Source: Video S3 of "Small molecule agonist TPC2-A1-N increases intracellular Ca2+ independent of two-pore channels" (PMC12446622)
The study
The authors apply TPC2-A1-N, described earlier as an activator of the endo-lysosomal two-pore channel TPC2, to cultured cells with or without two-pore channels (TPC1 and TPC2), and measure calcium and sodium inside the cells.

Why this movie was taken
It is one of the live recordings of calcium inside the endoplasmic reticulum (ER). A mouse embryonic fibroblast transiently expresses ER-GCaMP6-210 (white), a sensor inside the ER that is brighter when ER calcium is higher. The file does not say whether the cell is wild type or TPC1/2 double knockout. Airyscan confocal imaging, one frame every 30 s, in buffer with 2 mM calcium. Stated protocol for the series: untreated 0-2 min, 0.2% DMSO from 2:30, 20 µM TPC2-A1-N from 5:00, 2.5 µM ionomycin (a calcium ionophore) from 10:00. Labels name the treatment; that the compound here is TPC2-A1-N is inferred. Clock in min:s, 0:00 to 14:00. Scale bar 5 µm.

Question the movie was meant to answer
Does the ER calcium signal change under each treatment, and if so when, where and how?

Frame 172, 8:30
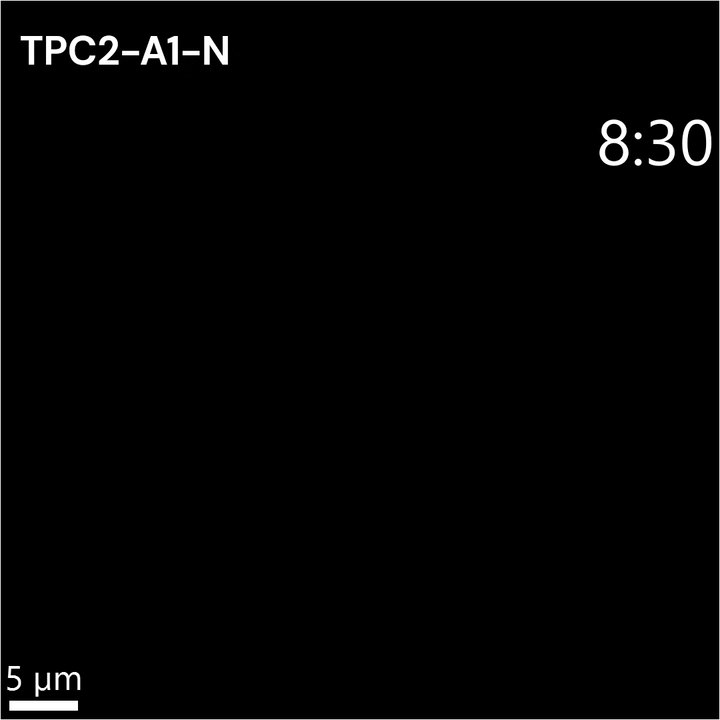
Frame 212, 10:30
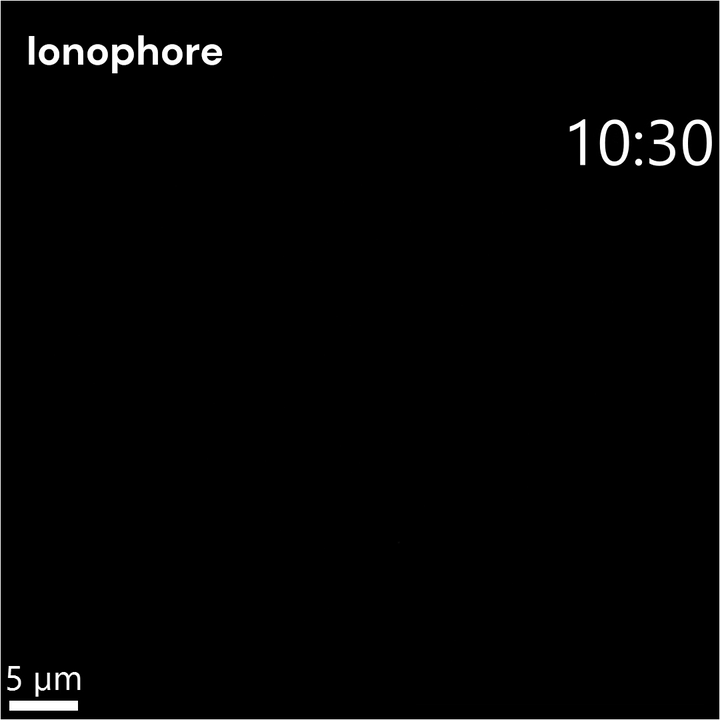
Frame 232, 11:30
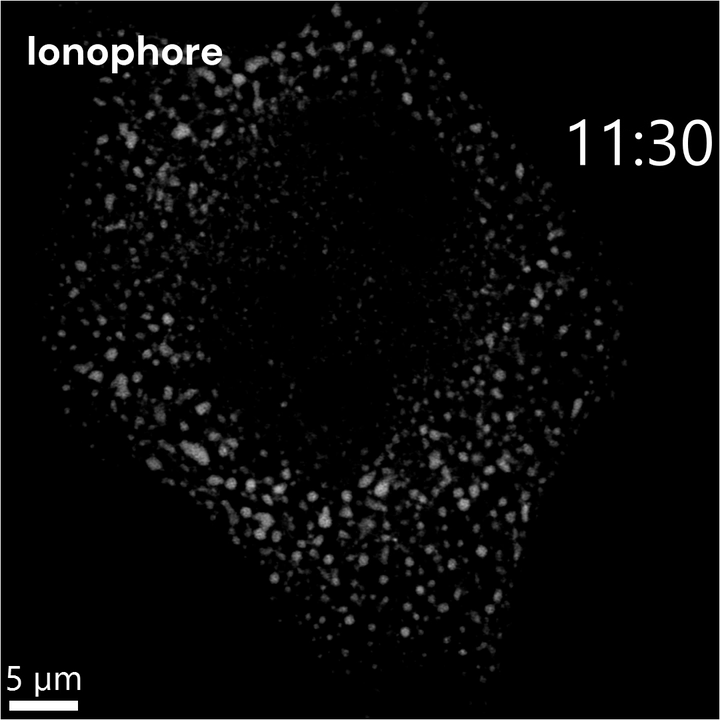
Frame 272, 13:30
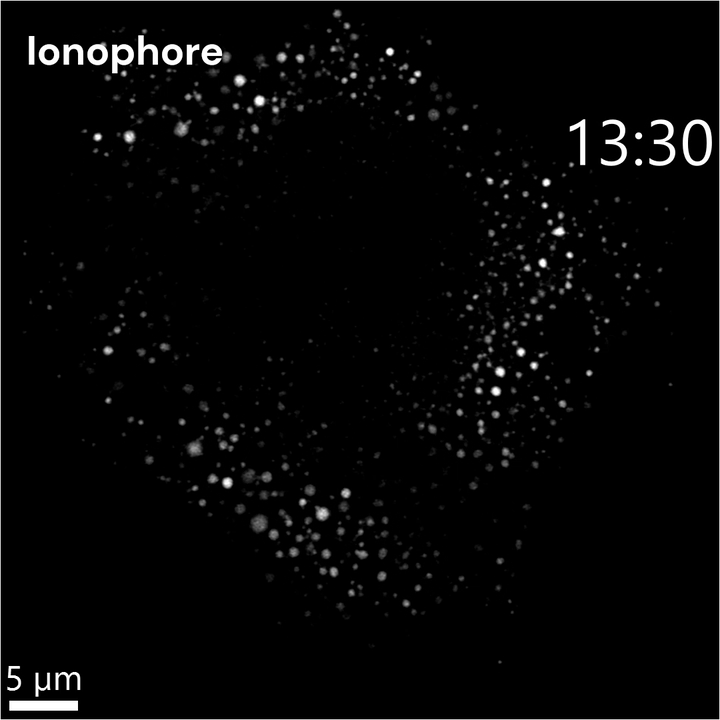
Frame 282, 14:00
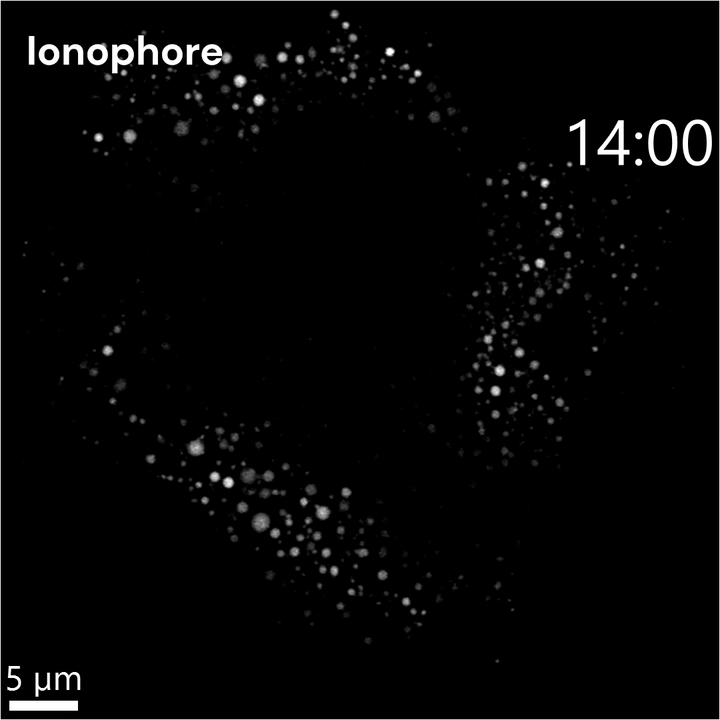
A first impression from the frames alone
ER signal switches back on across the whole cell in one interval after a silent delay. Seen: essentially nothing at 10:00, 10:30 or 11:00, then vesicles visible everywhere at 11:30 and near peak at 12:00. There is no front and no visible ramp. Established: a sensor half-saturated near 210 µM needs very high luminal calcium, and an ionophore pushes calcium in the ER and cytosol toward each other. Inference: relighting in an ER that could not hold calcium a minute earlier may report failure of the plasma membrane barrier or of calcium extrusion, letting external 2 mM calcium flood in, more than orderly ER refilling. In that case it marks the onset of cell injury. Relief of acid quenching and refocusing remain alternatives.

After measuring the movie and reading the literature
Ionophore relights the emptied ER after a delay
After the drug has emptied a cell's internal calcium store, a calcium ionophore relights the store's sensor after a delay; the paper's own graphs already show this, including with the store's calcium pump blocked, and calcium entering from the medium is the likeliest cause, though no calcium-free test of it exists.

The ER of this fibroblast, named wild type in the supplement, goes dark under TPC2-A1-N and relights after ionomycin. The key test, ionomycin on the ER sensor without external calcium, was not done, and cytosolic calcium, membrane integrity and ER pH were not measured; cause is inferred.

Seen: signal at most 0.0001 of its start from 8:00 to 11:00, 0.38 at 11:30, 0.53 at 12:00, then falling to 0.15 by 14:00. All 98 sampled ER tiles are lit at 11:30. It is less of a switch than described: 11:30 is about three quarters of peak, the upper cell lags, sampling is 30 s and the background is clipped to black.

Relighting occurs in 4 of 4 ER movies, two wild type and two knockout, first at 10:30, 11:30, 11:30 and 16:30, so TPCs are not required. In S4 it is weak and patchy.

The paper already plots it. In Fig 5A and 5B all 28 plotted knockout cells, read by eye, lie flat after ionomycin in 2 mM calcium, rise, and hold a plateau. The text states the increase. Fig 5A cells had thapsigargin, so pump-driven refilling is not needed, one of the tests the first reader asked for. Fig S10, stills of this movie, could not be opened.

The likeliest account is passive filling from the medium through the ionophore. S2 first loses its last ER signal and then relights. In S5 the cytosol-facing sensor jumps mainly when calcium is added after ionomycin; in S6 both steps are similar in fold, so that support is uneven. Setting ER calcium from outside with ionophore is an established calibration: GCaMPer with ionomycin, A23187 and thapsigargin (PMC4599735).

Several measurements fit less well. S4's 6.5 min wait exceeds the plotted lags, S1 and S2 rise more steeply than the traces, and all four filmed cells fade while the plotted cells hold. The plotted cells are not the filmed ones, so their plateaus do not prove the filmed cells healthy.

The reader's reading is half right. Flooding from outside is favoured. That relighting marks injury is untested and not required: the ionophore is itself a leak, and S2 relights as a network and breaks up later. The fading could be later injury or sensor loss, as noted for another ER probe. Acid-quench relief remains possible as a contributor.

The score is low because the relighting is in the source paper and nothing about it is left as new beyond its uneven, vesicular form in this cell.

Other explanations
1. Onset of injury or loss of barrier beyond the ionophore's own leak: about 11%. Seen, for: fading in 4 of 4 movies; vesicles on relighting in 2 of 4 (main, S1). Against: S2 relights as a network (solidity-weighted 0.49; 0.53 at 4:30) and breaks up later; plateaus hold for minutes in 28 plotted cells. Those are other cells, all KO, given 25 µM drug or thapsigargin, so they do not clear the cells filmed here. Fading may instead be later injury or loss of sensor; partial washout of the D4ER probe after ionomycin or permeabilisation is reported (PMC5038697). Decisive test (dye exclusion) cannot be run.
2. SERCA or store-operated refilling as sole cause: about 3%. Against: relighting after thapsigargin in 16 plotted cells; no refilling for minutes in 2 mM calcium before ionomycin.
3. Relief of acid quenching as sole cause: about 4%, possible contributor. Against: ionomycin did not perturb an ER calibration, in permeabilised HEK cells with other indicators (PMC7181174). No pH sensor here.
4. Refocus, display rescaling or splice: about 1%. Against: 4 of 4 movies at different clock times, and the traces. Clipping exaggerates abruptness only.

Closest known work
Nearest: PMC12446622 (the source, opened): same cells, sensor, dose and event, plotted in Fig 5A/B. Left as new: nothing about the relighting itself; only the unplotted detail that main relights unevenly and as vesicles.
PMC4599735 (opened): GCaMPer in cortical neurons; ionomycin + A23187 + thapsigargin equilibrate the ER with chosen external calcium, in-cell affinity 238 µM. Same principle; differs in cells, ionophore mix and end-point reading.
PMC7181174 (opened): SERCA-inhibited ER equilibrated with medium, ionomycin added to speed it; permeabilised HEK cells, where ionomycin caused no further change.
PMC4214425 (opened): ionomycin used to empty the ER in HeLa, the opposite direction.
PMC5038697 (opened): reports ER probe washout after ionomycin; bears on fading.
PMC2668765 (opened): ionomycin causes ER fission in neurons, needing NMDA receptors; bears on vesicle shape only.
PMC10046164 and PMC7438849 (opened): nothing useful on ionomycin.

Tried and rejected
Front from the cell edge: edge-distance correlation with the early/late ratio is 0.352 in main, but 0.06-0.21 and not significant in the other three movies, so no common front; main has a top-to-bottom gradient. Hidden ramp in dark frames: none in main at 20x gain; slight early signal in S1 at 10:00 (22 px) and S2 at 11:00 (F/F0 0.0008). Searches for ionophore-driven ER relighting in intact cells returned calibration and unrelated papers.

